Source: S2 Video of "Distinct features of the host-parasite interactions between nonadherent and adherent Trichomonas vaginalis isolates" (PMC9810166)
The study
The authors compare two isolates of this sexually transmitted, single-celled parasite, T1 (nonadherent) and TH17 (adherent), using binding assays, electron microscopy and live imaging to look at attachment, cell shape and motility.

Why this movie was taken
It is part of the basic description of the two isolates; a companion movie films T1. Here TH17 trophozoites, with no drug treatment and no host cells mentioned in the caption, were cultured in a T25 plastic flask for 1 h before recording. There is one greyscale panel, with no fluorescent marker described; it looks like phase contrast, which the paper uses for cell shape in flasks, so bright halos are optical and not a reporter. The caption gives 1 frame per 30 s over 10 min, but a clock printed in the last usable frame reads 300 sec, so the exact interval and length are uncertain. No scale bar is given. The paper does not identify the small dark or bright bodies between cells.

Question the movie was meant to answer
What shapes do TH17 trophozoites have in the flask, and how, if at all, do they move?

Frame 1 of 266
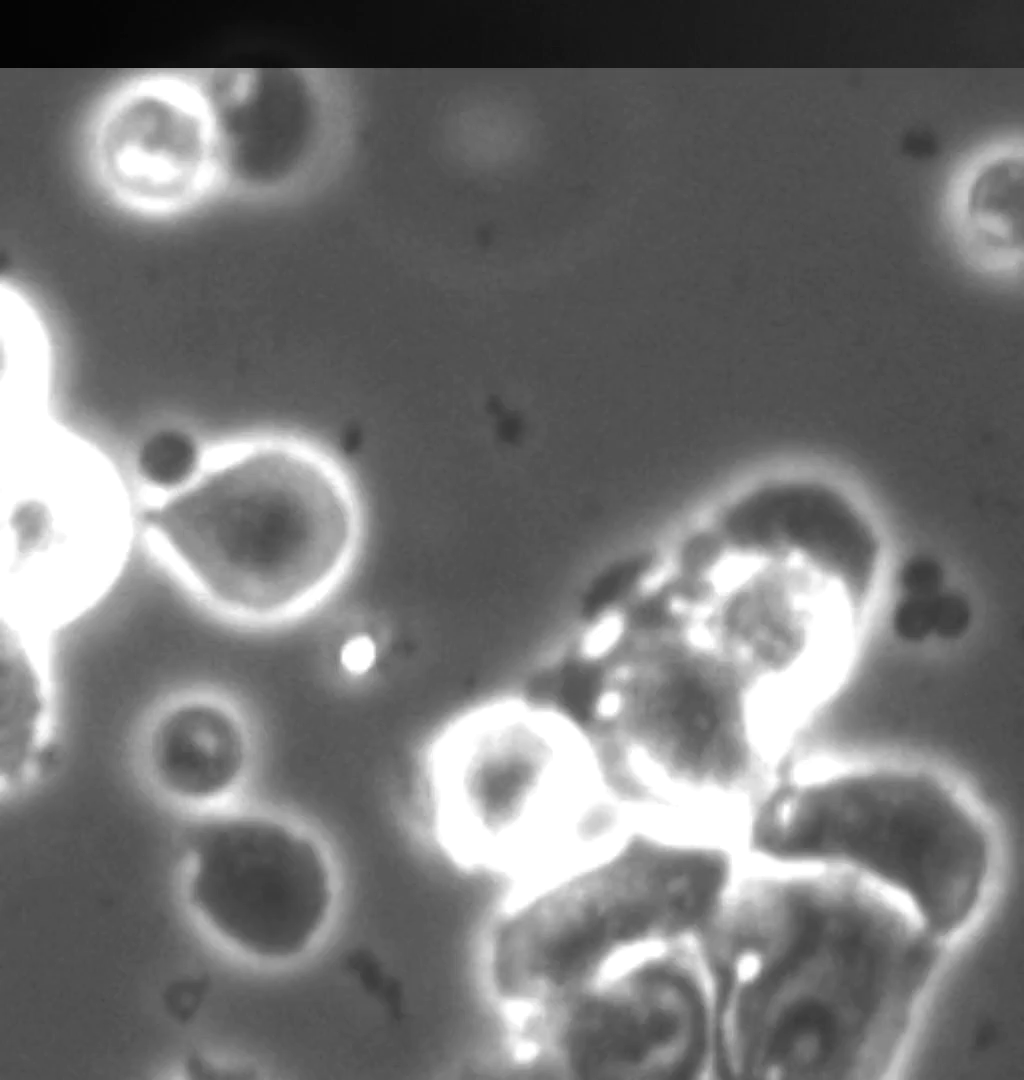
Trichomonas vaginalis trophozoites are single-celled parasites that live on the urogenital lining. A free trophozoite is typically pear-shaped and swims with four anterior flagella and a fifth running along an undulating membrane, while a microtubule rod, the axostyle, stiffens the cell and projects at its rear. On contact with host cells or some surfaces, adherent strains can become amoeboid: actin remodelling flattens the body and pushes out broad lamellae, enlarging the area for attachment and crawling. Adherent isolates also tend to clump. The movie asks which of these forms TH17 takes in the flask after an hour, and whether it swims, crawls or stays put.

The population is already mixed. Several cells are rounded, and one is drop-shaped, its tapered end touching a very bright, probably thick clump. In the large cluster, neighbouring trophozoites press together; some are spread into thin, phase-dark sheets with smooth curved margins, including a crescent-shaped lobe and a dark cap around granular cytoplasm, while others stay tall and strongly haloed. The two cells at the cluster's base look different: each shows a large, sharply outlined nucleus, more than half as wide as a trophozoite. They are probably human epithelial cells, although the caption mentions none, so the parasites may be gathering at host-cell edges and this cluster cannot show aggregation without host cells. One frame cannot show crawling either. Flagella are not resolved, and the small dark spheres between cells remain unidentified.

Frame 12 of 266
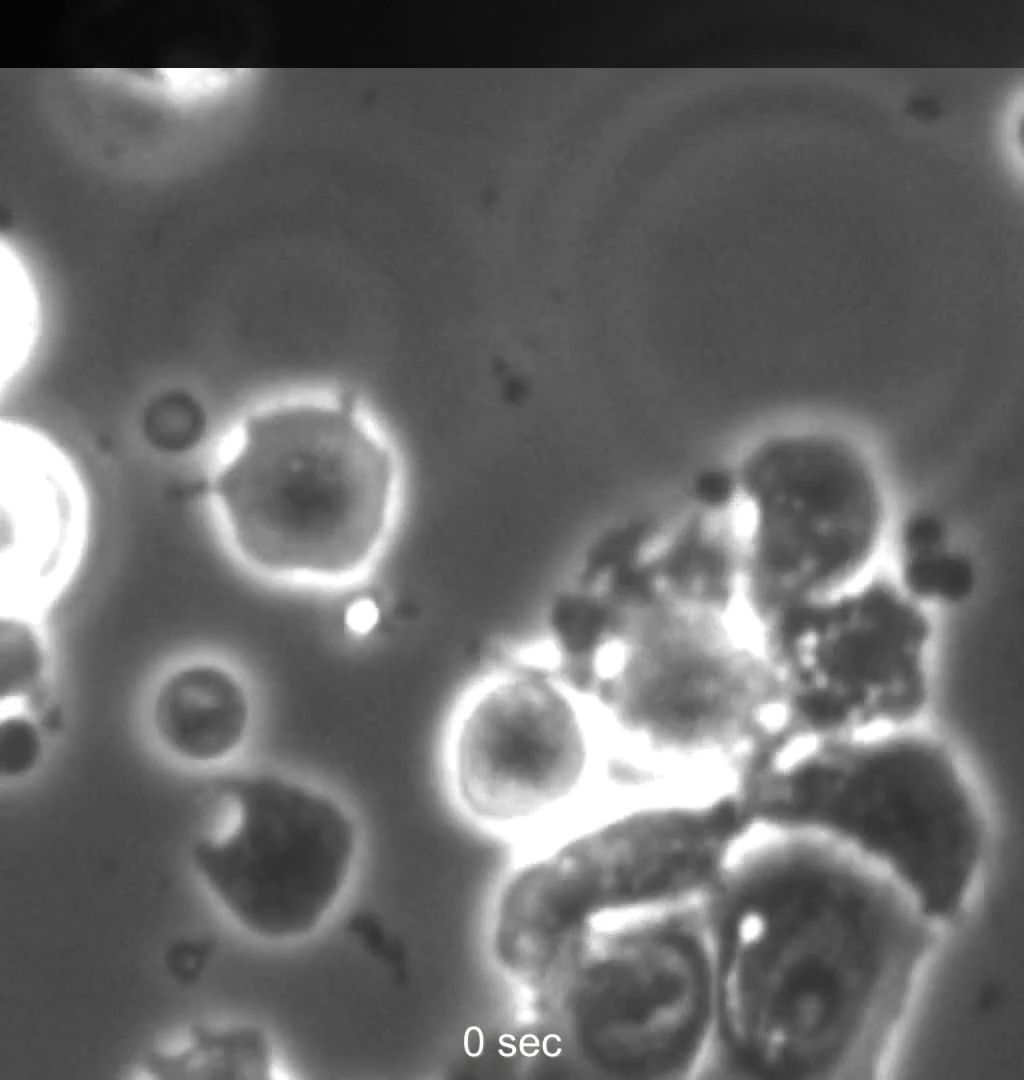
The trophozoites are remodelling while staying attached, and some in the cluster appear to be spreading onto the plastic. A tall, strongly haloed cell loses most of its halo and becomes a phase-dark, granular sheet with an irregular edge, probably flattening by actin-driven protrusion, though reorientation could contribute. The dark cap above it now has its own boundary, so it was probably a separate cell rather than a lobe around that cytoplasm.

The drop-shaped cell and the bright clump part company. The clump draws back while the cell withdraws its taper, takes on a broad, blunt-cornered outline and shifts about a quarter of its width away, beyond the drift shared by nearby particles. This suggests release at one contact and new adhesion elsewhere, although which side let go is not shown; a thin dark process remains on the side facing the clump and could be a retraction fibre or the projecting axostyle. The crescent-shaped cell keeps its place, and the small round cell barely changes. The clock still reads 0 sec, so no rate can be given.

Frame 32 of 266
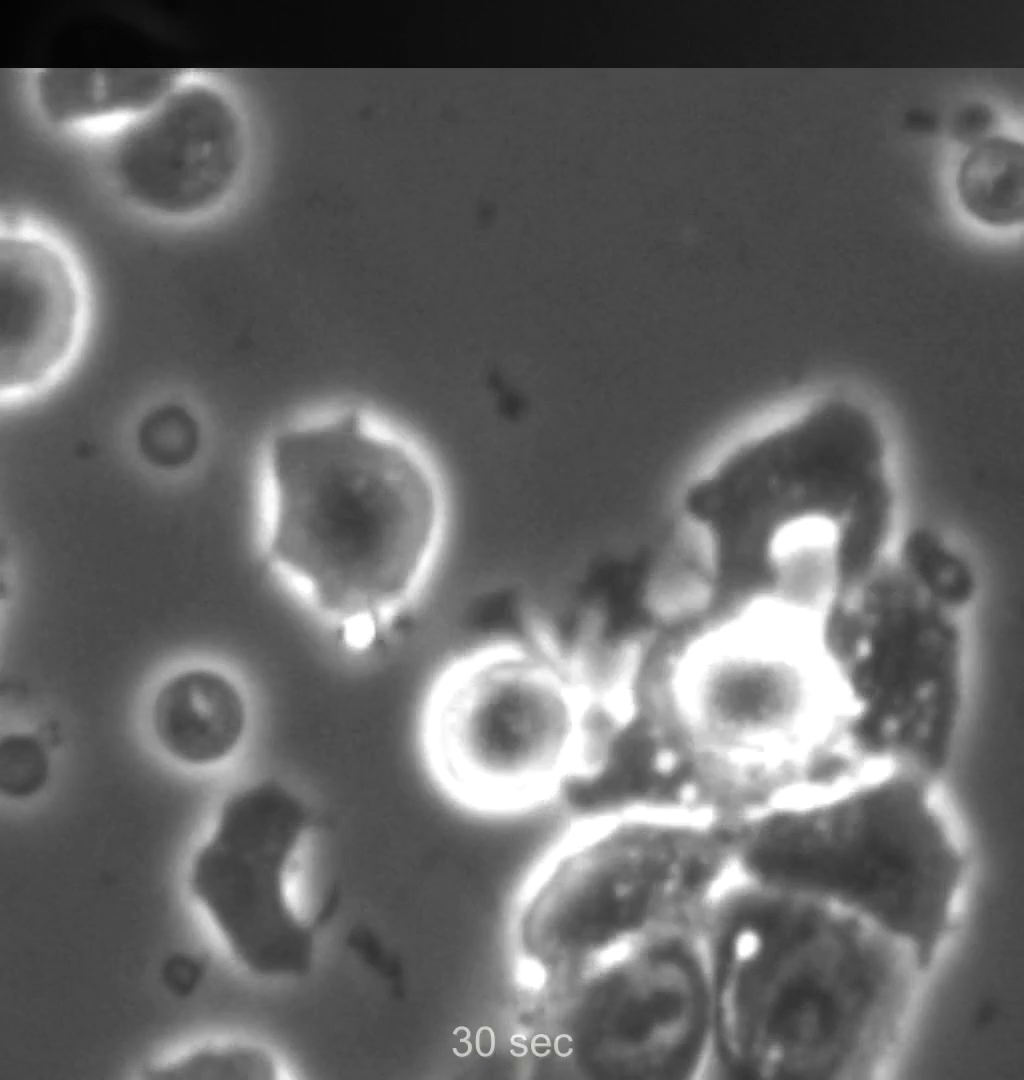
TH17 now shows crawling as well as shape change. The former drop-shaped cell keeps moving after its contact with the clump has been lost: its trailing point and thin process disappear as the body moves toward a stationary bright particle and touches it, shifting well beyond the shared drift. Forward adhesion with rear detachment, probably driven by actin, would explain this better than flagellar swimming. The clump itself leaves the field.

In the cluster, the capping trophozoite extends into a broad, angular, phase-dark sheet, while its hazy neighbour gathers into a tall, haloed body and then grows a blunt, smooth protrusion toward it. That could be a pressure-driven bleb or an actin-filled pseudopod. Cells are therefore both flattening and rounding up. A lone flat cell becomes C-shaped as a bright region, perhaps thicker cytoplasm, appears on its opposite side.

A blurred cell beside another comes into focus as a dark body, probably settling onto the plastic. Round cells cross the open space, swimming or drifting. The clock moves from 0 to 30 sec, but about five separate images pass within one label, so the true interval, and hence the speed of these changes, stays uncertain.

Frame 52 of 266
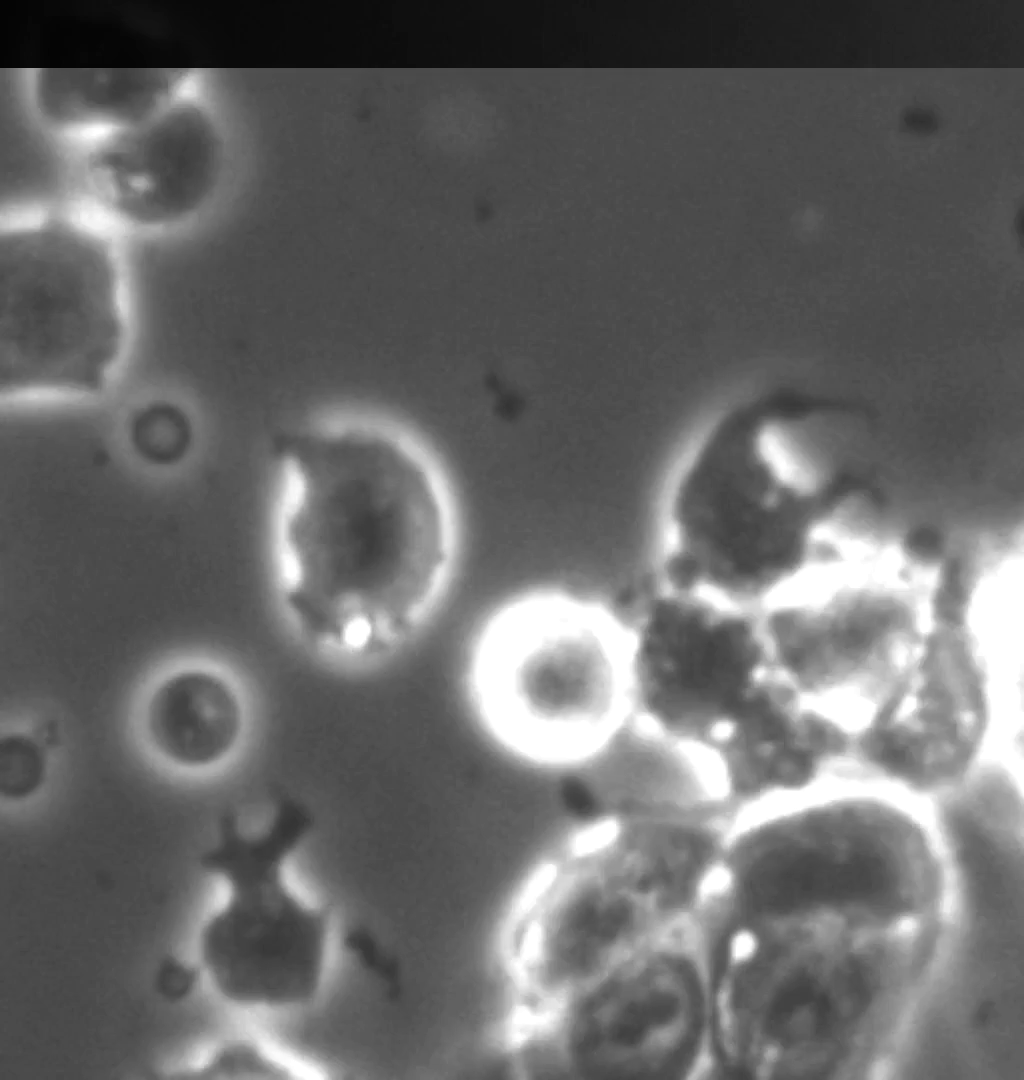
The trophozoites keep reshaping on the plastic, and a lone flat cell now looks polarised. Its C-shaped body narrows at a waist, its blunt end advances beyond nearly stationary particles, and its opposite end thins into a fork. This fits actin-driven advance with a rear still held at a few adhesions, although the prongs could be exploratory pseudopods. The bright patch that I suggested was thick cytoplasm becomes an open notch, so it was more likely halo in a concavity.

The former drop-shaped cell stops travelling, but its margin passes the bright particle, covering or surrounding it; uptake is not shown. A round cell near the upper pair becomes square and meets it, its straight sides suggesting membrane pulled taut between anchored corners.

In the cluster, the blunt protrusion loses its form as the tall cell rounds; the later rearrangement is too crowded to trace. The capping sheet rounds, then hollows on one side. A round cell passes through, while small isolated ones barely change.

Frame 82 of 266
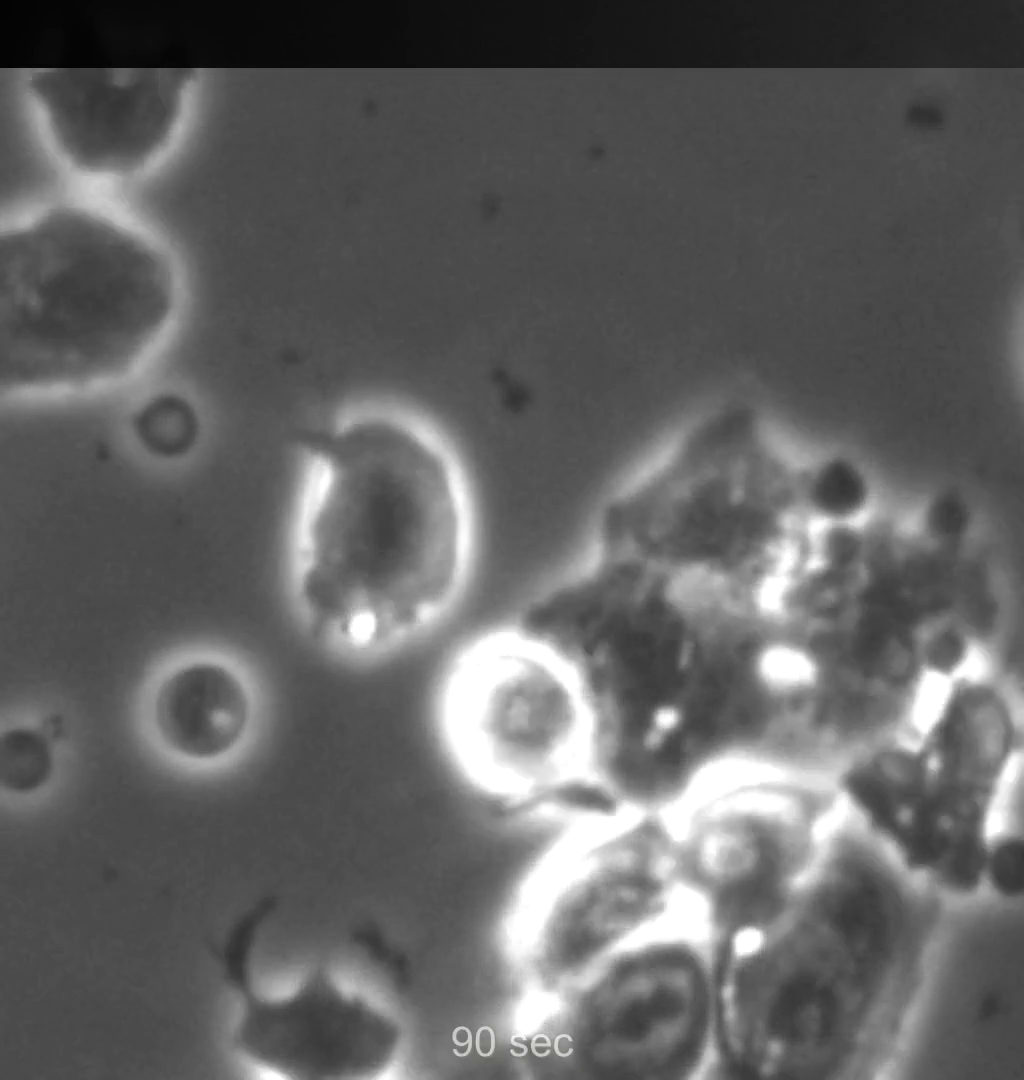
Spreading now dominates the upper cluster. The tall, haloed trophozoite first rounds up, then loses its halo and flattens into a granular sheet, while the capping cell fills its hollow and widens. By 90 sec the sheets form a nearly continuous dark patch, probably closely packed or overlapping; fusion is not shown. A granular cell at the outer edge flattens, slides along its neighbours and contracts at the cluster's base, so contact does not stop crawling.

Spreading is reversible: the bright round cell partly flattens, touches the former drop-shaped cell, then separates and rounds up again. Its adhesion was probably too weak to hold the flattened form.

The forked cell pulls in its prongs, becomes crescent-shaped and advances well beyond shared drift, trailing a thin arm. This favours a rear held by retracting adhesions. The former drop-shaped cell narrows, with the bright particle still at its edge, so uptake looks less likely. Rounded cells still come and go, swimming or drifting.

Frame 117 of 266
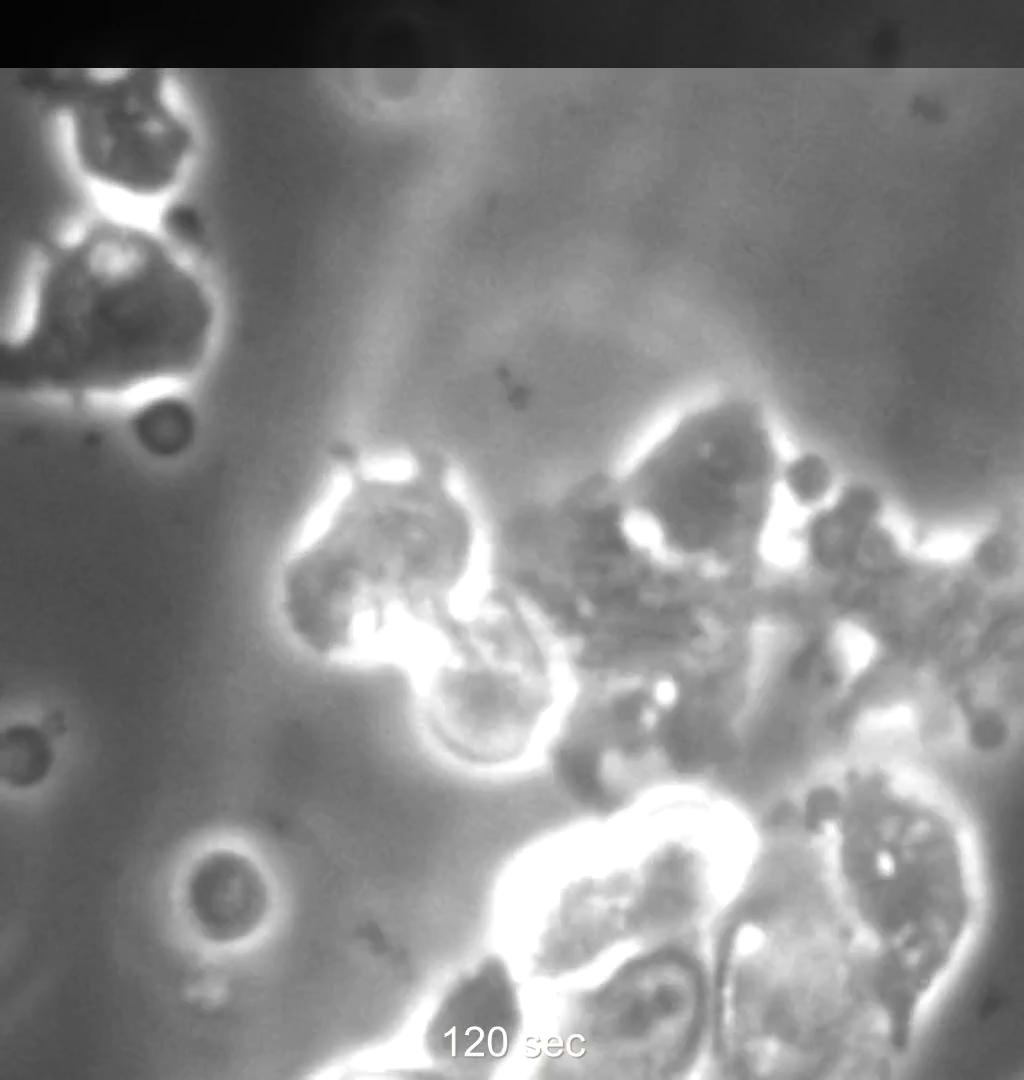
Spreading in the cluster now gives way to partial separation. The nearly continuous sheet opens along bright gaps, and the upper trophozoite regains its own margin, so these were closely packed cells, with no sign of fusion. Retraction of their edges would pull them apart; because myosin genes appear to be absent from T. vaginalis genomes (PMC5583752), actin turnover and membrane tension are likelier sources of force than actomyosin. The latest haze probably comes from something out of focus above them, so the paler cytoplasm need not mean thinning.

The forked cell supplies the clearest crawling: it draws in its curved arm, becomes blocky and reaches the cluster's edge as the clock passes from 90 to 120 sec. The dark rod it brushes past, which could be taken for a second arm, has lain fixed on the plastic since the start. At the cluster's base, the granular cell elongates and tapers, perhaps as its rear retracts.

The bright round cell flattens again and re-establishes contact with the former drop-shaped cell, which bends around a bright hollow where they meet. The small isolated round cell that had held its place since the start is gone from it by 120 sec. Contacts are therefore being remade as well as lost.

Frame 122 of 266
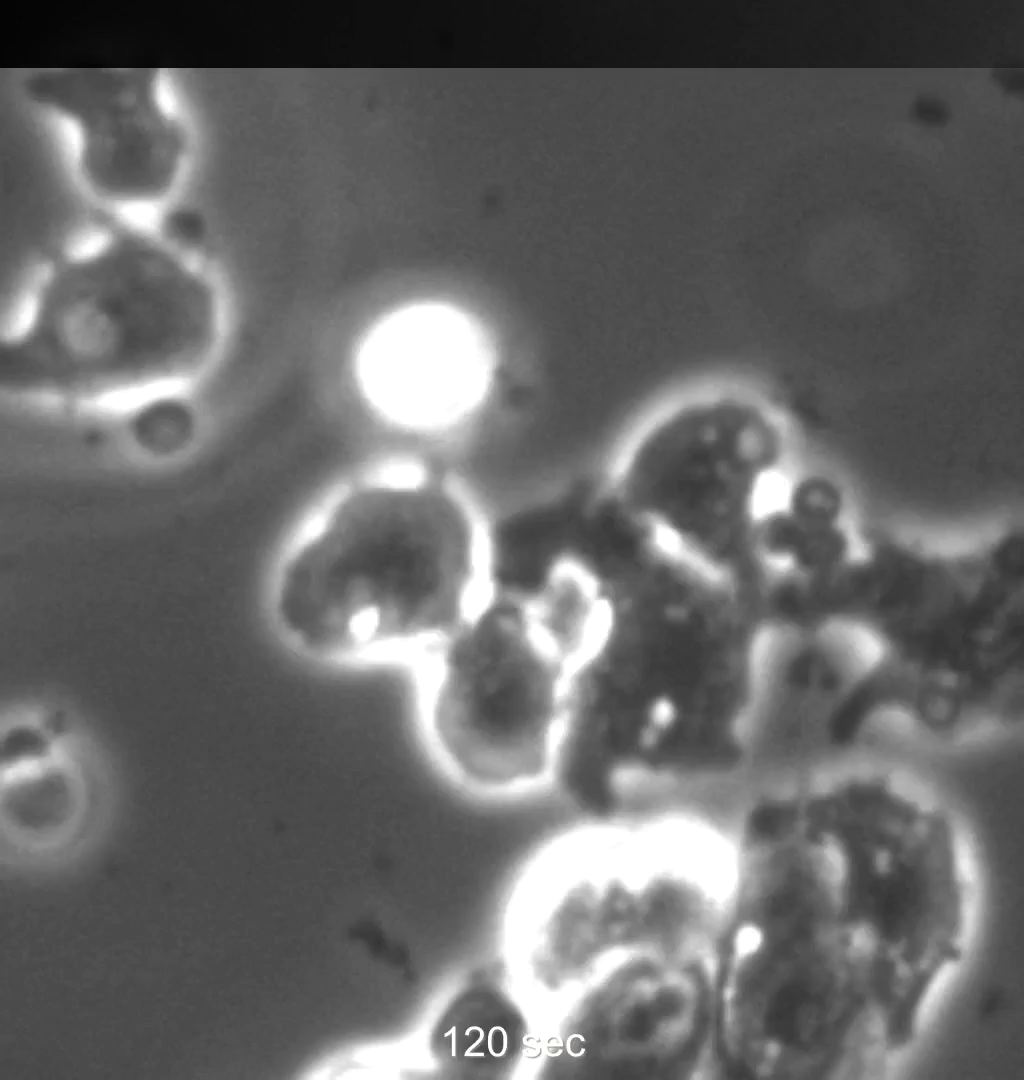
Contact between the paired trophozoites is now tighter. The former drop-shaped cell fills most of the bright hollow in its side, leaving chiefly the stationary bright particle visible there, and its once-round partner loses most of its internal brightness, becoming a phase-dark, granular body pressed against both it and the cluster's sheet. This fits renewed flattening and adhesion, probably by actin-driven protrusion, though clearing haze exaggerates the darkening. A pale, bright-rimmed pocket appears between partner and sheet; it could be an unclosed gap or a small raised protrusion.

The sheet itself is again dark and granular, supporting the view that haze had only made it look thin. The upper trophozoite swells from an angular to a domed outline, keeping its bright seam with the sheet, so the cells stay distinct. A pale round body near its edge could be a vacuole or one of the neighbouring small spheres overlying it.

Meanwhile an intensely bright sphere arrives beside the pair, perhaps a tall, unattached trophozoite, and a passing round cell moves off. Loose cells therefore exchange quickly while spread ones hold on; the clock still reads 120 sec.

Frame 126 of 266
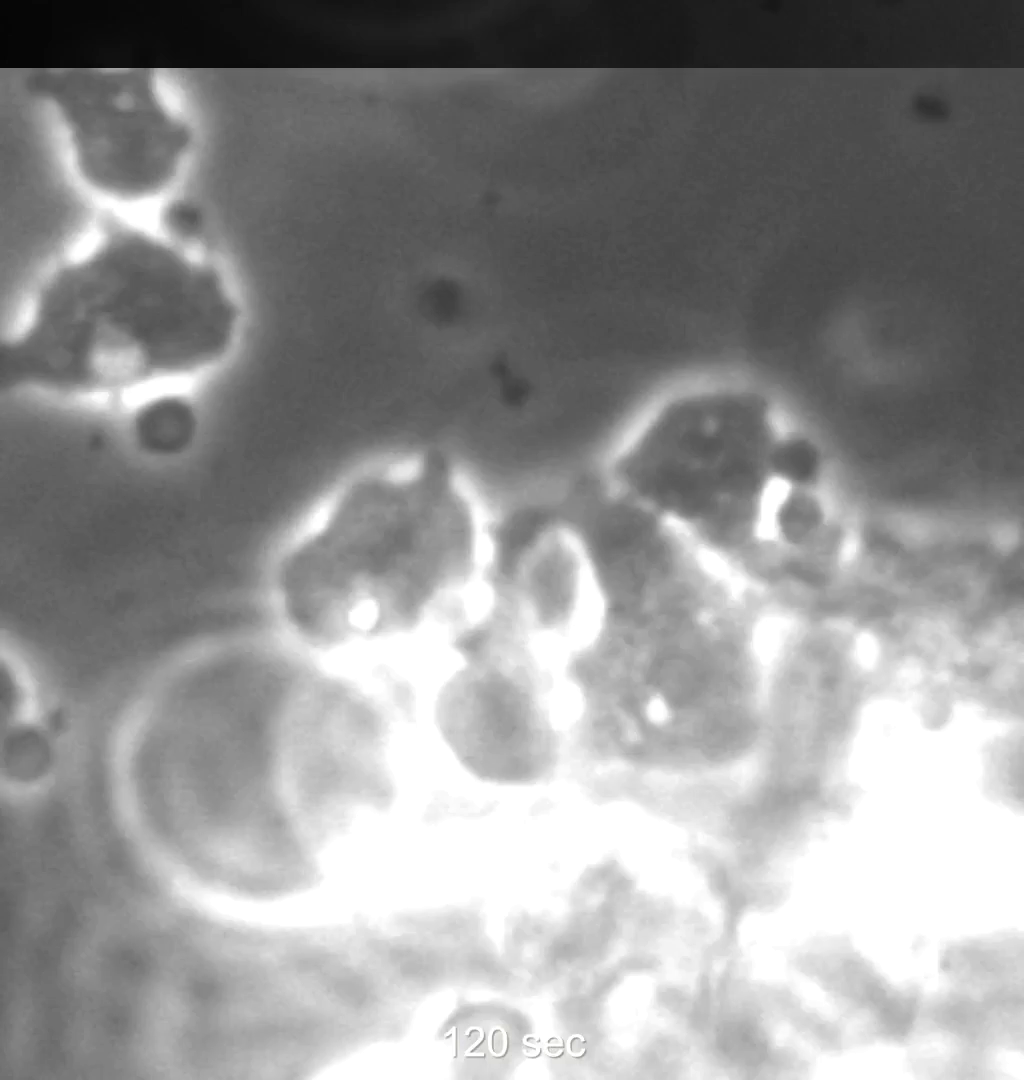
The attached trophozoites keep their contacts while loose material moves over and away from them. The upper cluster cell changes from a domed to a straighter-sided, angular body, its margin probably pulled taut between anchored corners, yet the bright seam with the sheet persists. The small dark spheres beside it shift position, so they are mobile or carried along by its edge. In the distant pair, the lower cell's rounded side becomes angular and its pale inclusion, probably a vacuole, changes place and shape, consistent with moving cytoplasm.

The intensely bright sphere has gone within the same 120-sec reading, supporting an unattached object that swam or drifted off.

Glare and large pale discs now cover the lower cluster, probably an out-of-focus clump passing above, so the partner's apparent shrinkage and the sheet's paleness cannot be read as rounding or thinning. The former drop-shaped cell holds its outline. The pocket beside the partner becomes a smoother oval, still either a gap or a protrusion.

